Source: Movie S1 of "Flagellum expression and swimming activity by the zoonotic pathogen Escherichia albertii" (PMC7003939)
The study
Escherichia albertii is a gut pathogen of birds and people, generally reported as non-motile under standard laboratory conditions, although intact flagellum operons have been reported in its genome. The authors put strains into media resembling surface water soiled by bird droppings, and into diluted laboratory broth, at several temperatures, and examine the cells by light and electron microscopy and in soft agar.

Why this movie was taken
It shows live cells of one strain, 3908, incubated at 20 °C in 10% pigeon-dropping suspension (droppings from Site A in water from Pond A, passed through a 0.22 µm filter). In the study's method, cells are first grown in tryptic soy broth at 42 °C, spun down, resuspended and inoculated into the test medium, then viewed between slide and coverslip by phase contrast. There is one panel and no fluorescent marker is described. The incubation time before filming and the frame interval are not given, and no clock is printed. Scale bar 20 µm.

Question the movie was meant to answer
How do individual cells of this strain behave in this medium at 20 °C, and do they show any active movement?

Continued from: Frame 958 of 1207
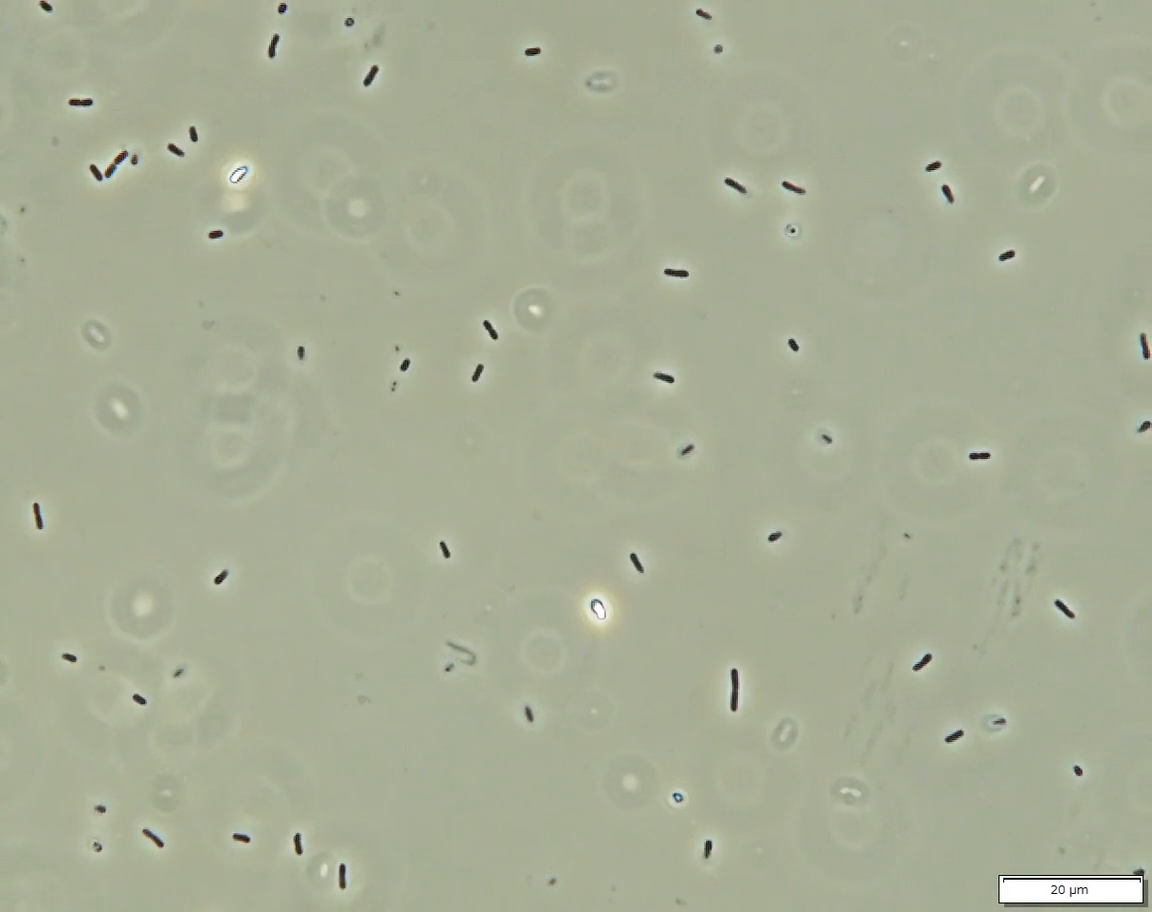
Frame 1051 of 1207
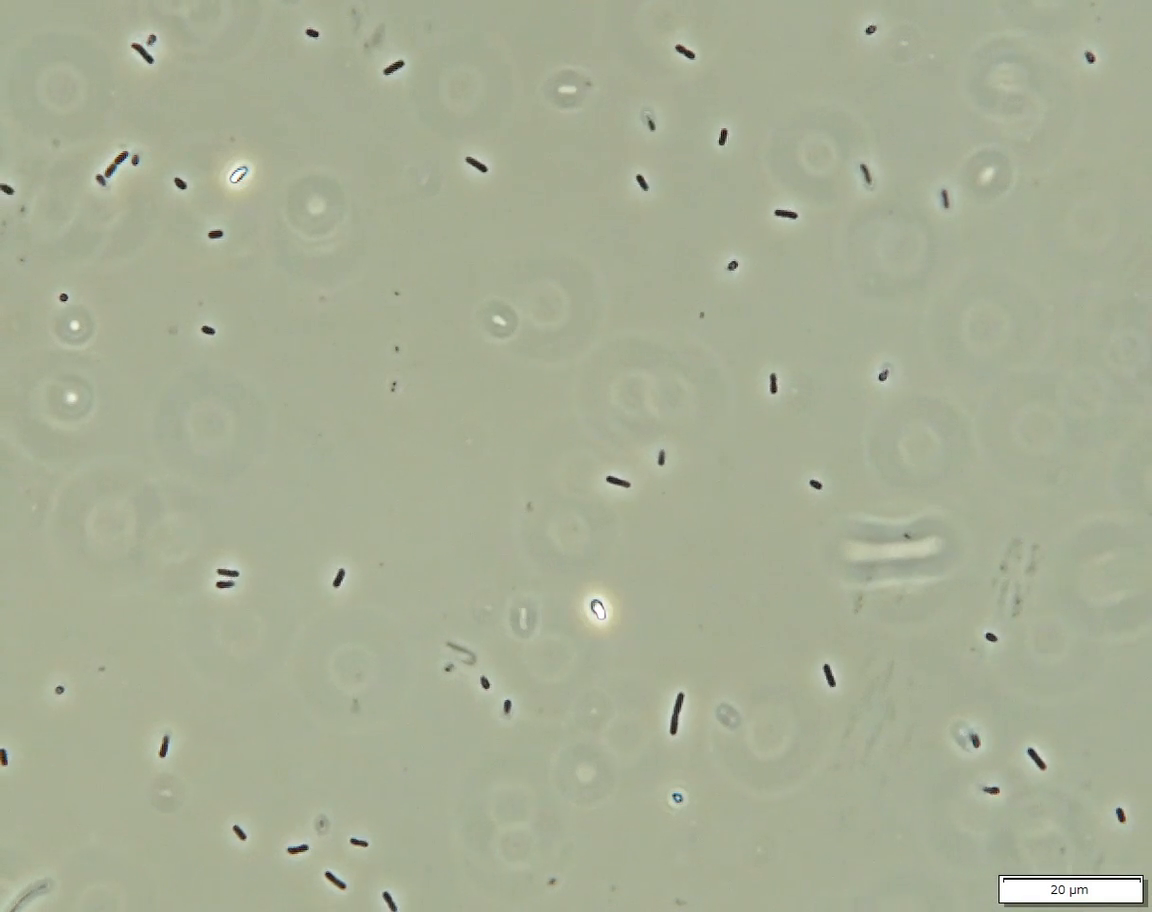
Elongated cells of strain 3908 also swim, and they are probably not one-off curiosities. A filament about 13 µm long enters from the right and advances roughly 37 µm along its own axis in fairly even steps, while a speck it overlaps stays put. Its body straightens as its heading turns gently clockwise, and it blurs as its depth changes; its pale core is a defocus effect. Whether this is the filament that left earlier is unknown, but a second pale, curved body reaches the lower-left corner at the end, so at least two such cells probably exist.

A nearby rod of about 3.5 µm swims 64 µm almost straight the same general way, only slightly faster. Elongation therefore need not slow a cell much, perhaps because thrust, as in elongated E. coli, comes from flagella along the whole body.

The 6 µm rod turns about 190° more clockwise over 15 µm, at uneven pace. In the lower left, the tethered spinner makes about 1.7 more clockwise turns, while two neighbours, one of them newly settled, only rock or drift slowly in angle.

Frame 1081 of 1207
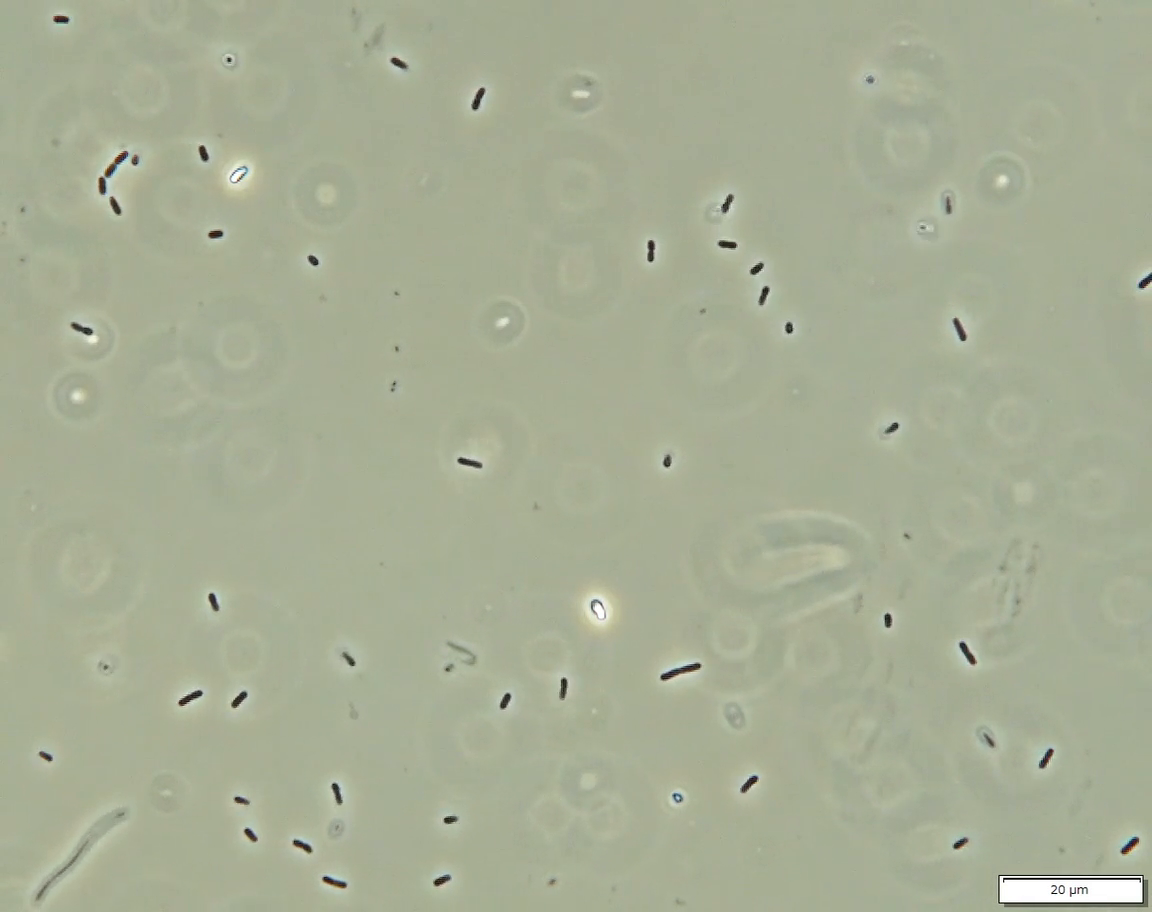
Strain 3908 definitely has at least two swimming filaments, because both are now in view and heading different ways. One, entering at the lower left, advances its leading end about 14 µm up and rightward. It is some 17–18 µm long, gently wavy and phase-dark where it focuses; the first filament was of similar length, so this may be its return. The other moves about 13 µm leftward, keeping its earlier pace as it blurs further. Matched pace on separate headings excludes drift and suggests that elongated cells are routinely powered, probably by flagella along the body.

To the right of the 6 µm rod, a short rod descends nearly 19 µm, curving clockwise while its body swings either side of its path, as a counter-rotating body would. The 6 µm rod turns about 60° clockwise but creeps only 6 µm, ending steeply angled to its path.

Another rod swims from the left edge to the third rod and ends beside it; whether it sticks is unresolved.

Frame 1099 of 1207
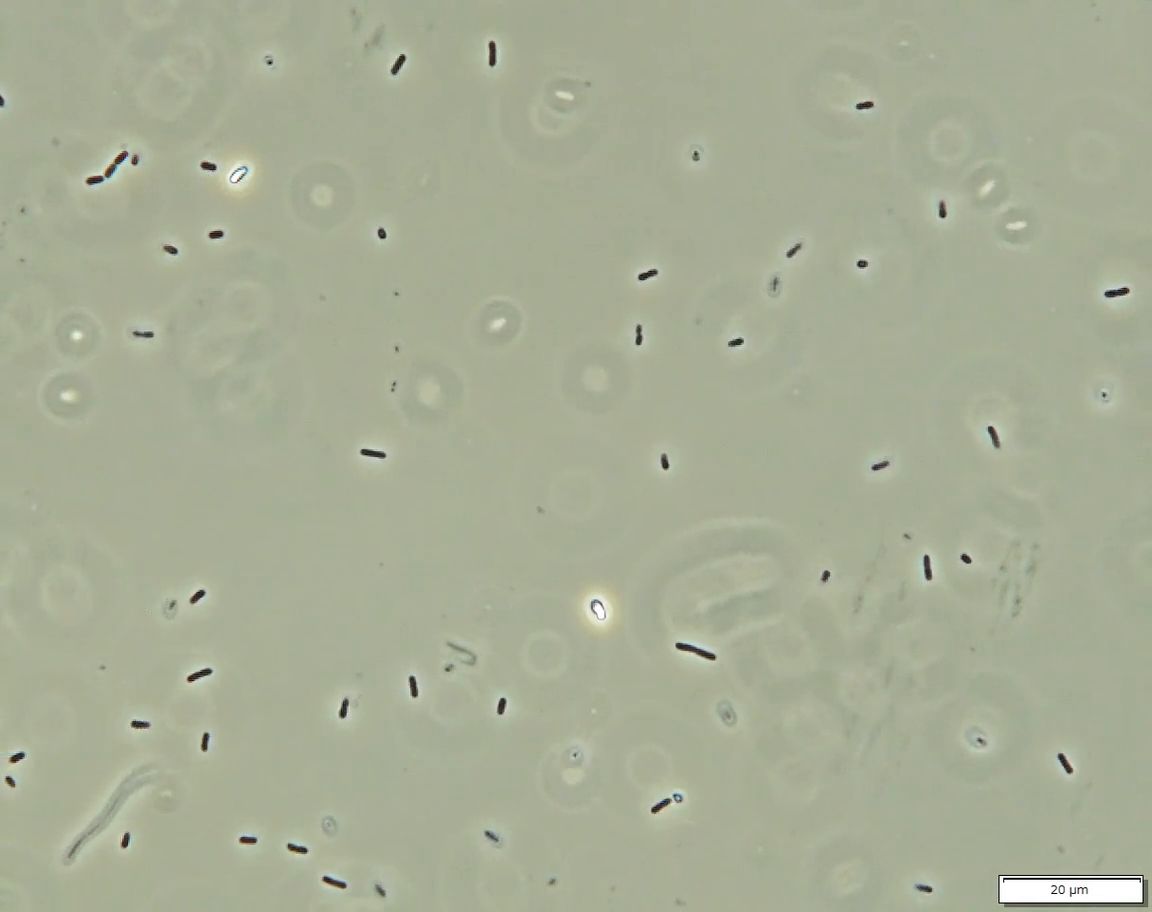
Strain 3908's swimmers keep breaking free of one another, so contact in this medium is usually brief. The rod that had just reached the third rod did not stick: it departs steadily, about 10 µm down and rightward, its body swinging widely. Such swings could be the body counter-rotating against an off-axis flagellar bundle, which would waste thrust. The third rod stays and swings its free end roughly 75° clockwise beside the unmoved pair. Elsewhere a rod swims about 13 µm across a small ring-like body without displacing it.

In the right half, a constricted pair descends about 12 µm in even steps while a rod crosses toward it over about 15 µm. Neighbouring rods there close up, then diverge, again as expected of chance encounters.

The lower-left filament advances another 7 µm or so, slower than these swimmers but steadily. The 6 µm rod turns about 35° clockwise and creeps 3–4 µm with its body angled roughly 50° to its path, supporting off-axis thrust or drag.

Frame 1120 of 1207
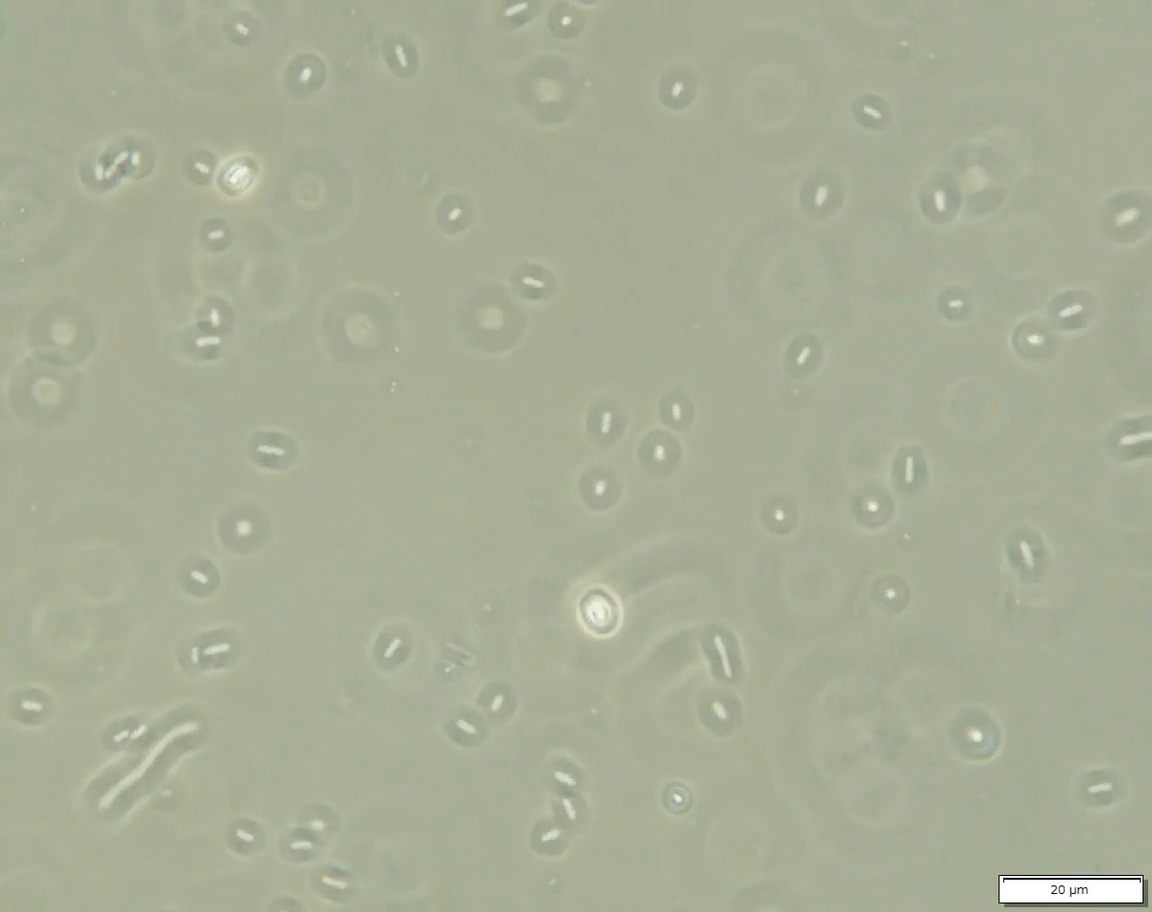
Strain 3908 keeps swimming unchanged, although nearly all its rods abruptly become pale with bright cores; this is a shift of focus, not lysis or sporulation. Attached and swimming cells blur alike, so many swimmers had shared the attached cells' plane, further support for running along that glass surface. It also strengthens the case that many faint bright-cored bodies seen earlier were ordinary rods at other depths; the two most brilliant bodies remain unidentified.

Propulsion carries straight through the shift. Right of the 6 µm rod, a rod of about 3.5 µm swims some 14 µm upward in even steps, while the constricted pair descends about 13 µm, and a neighbouring rod between them and the bright body barely moves. The filament advances roughly 8 µm, still flexing. The 6 µm rod turns about 50° clockwise and creeps 4 µm, its torque still poorly converted into travel. The original pair and the side-fixed rod hold their places.

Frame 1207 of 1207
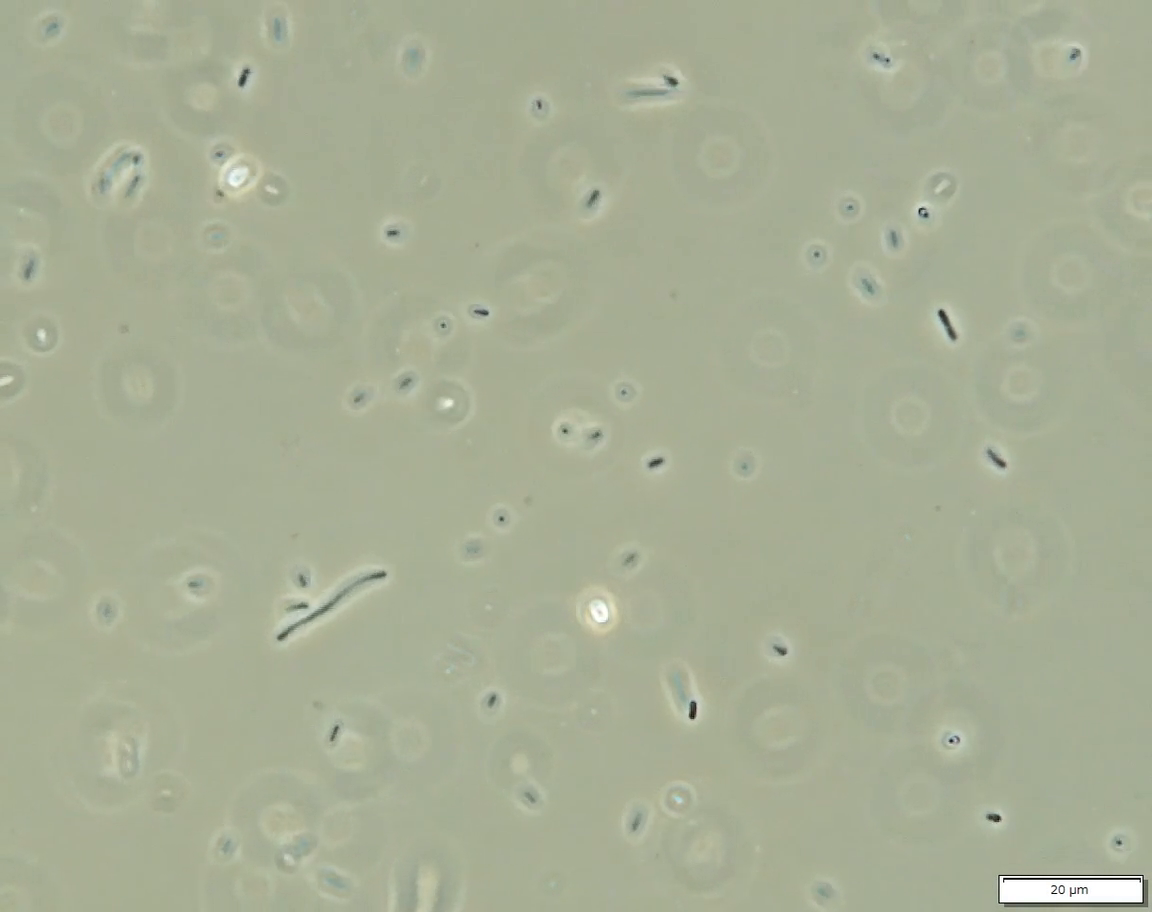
Strain 3908 is still swimming strongly at the end, and elongated cells remain powered. The filament slides about 34 µm past a small rod, which shifts only 6–7 µm and is not carried along. A deeply blurred elongated body, probably the second filament, moves steadily down-left, while another about 8 µm long enters at the top and curves leftward. A constricted pair covers roughly 28 µm in even steps. The 6 µm rod turns about 180° clockwise over only 14 µm; a separate small rod meets it and finishes against its lower end.

Focus passes back through the earlier plane soon after the shift, when attached and swimming cells alike are phase-dark again, so last time's pallor was optical. It then moves to another depth, where the original pair and side-fixed rod blur while a few swimmers are sharp, so swimming extends beyond the attached cells' plane.

The movie therefore shows active movement, most likely flagellar, in a mixed population of swimmers, rotating cells and attached cells. Without visible flagella or a comparison medium, it cannot show which filaments drive it, or whether the dropping filtrate or 20 °C induced it.

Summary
Strain 3908 behaves as a suspension of self-propelled rods, probably driven by rotary flagella too thin to see here. There is no clock, so times are frame numbers.

Frame 1 shows separate rods, joined pairs and a filament. By frame 79, rods and the filament have travelled in different directions, and most rods already curve clockwise, as E. coli does near a solid boundary (PMC4438609), while others run almost straight. The bias persists until the focus shift: of about 160 tracked paths longer than 30 µm, some 135 turn clockwise by more than 30° and only one turns counter-clockwise that far. Typical radii are 20–40 µm, and one rod completes a full circle (frames 517–670). Joined pairs swim as units (frames 406–670), and at least two filaments move independently by frame 1081. Cells crossing in the lower left at frame 724 disperse by 754. The focus shift near frame 1111 changes the cells' appearance, but swimming continues to frame 1207.

Some cells do not travel. One pair and a side-fixed rod below the upper-left bright body stay put throughout. Others rotate in place: a rod beside the pair makes about six or more clockwise turns, and one in the lower left spins faster the same way. Held neighbours that merely rock both ways show what thermal wobble looks like.

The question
Yes: many strain 3908 cells move actively in this medium at 20 °C. The movie answers the behavioural question clearly. Sustained paths go in opposing directions, arcs share one hand, a joined pair travels about 95 µm, and held cells turn one way for many turns. Fixed specks and attached cells exclude bulk drift, and thermal jiggling cannot sustain such runs or one-way rotation. Among in-focus cells that could be followed, roughly two thirds of the observed cell-time is swimming.

The mechanism is answered only partly, because flagella are unseen; clockwise circling and one-way rotation of held cells both point to rotary motors. True speeds and the motile fraction of the whole suspension cannot be given without a reliable frame interval and depth tracking. With no comparison medium or temperature, the movie cannot show what induced motility. Other E. albertii strains swim with peritrichous flagella in dilute broth at 20 °C (PMC7048735), which makes the same explanation likely here.

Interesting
1. Filaments about 17 µm long swim. Division may have stalled while propulsion continued, perhaps after the shift from 42 °C broth. Movement is certain; undivided structure and identity as strain 3908 are not. Membrane, DNA and flagellar staining, with a strain-specific label, would test this.

2. The 6 µm rod circles clockwise repeatedly at a radius of only 4–5 µm, its body skewed about 40° into the turn. From about frame 175 to 750 the centre of its circle moves by little more than 1 µm, then it slips about 3 µm. A flagellum snagged on glass explains the near-fixed centre best; off-axis thrust remains possible. Confidence in the confined turning is high, in its cause moderate to low. Flagellar labelling with fast imaging in non-stick chambers would separate these explanations.

3. I identified no clear tumbles, and most spinning cells never reversed, so the motors may rarely switch direction. One exception, a rod turning on the spot in the lower left, rotates counter-clockwise early on and clockwise after about frame 175, through a motor switch or a change in how it was held. Chemotaxis genes have not been found in E. albertii, yet other strains were reported to run and tumble (PMC7048735), and in E. coli a nearby surface itself suppresses tumbles (PMC5082759). Confidence is moderate, because brief tumbles could be missed and most paths hug glass. High-speed three-dimensional tracking away from surfaces, attractant steps and tethered-cell assays would test switching.

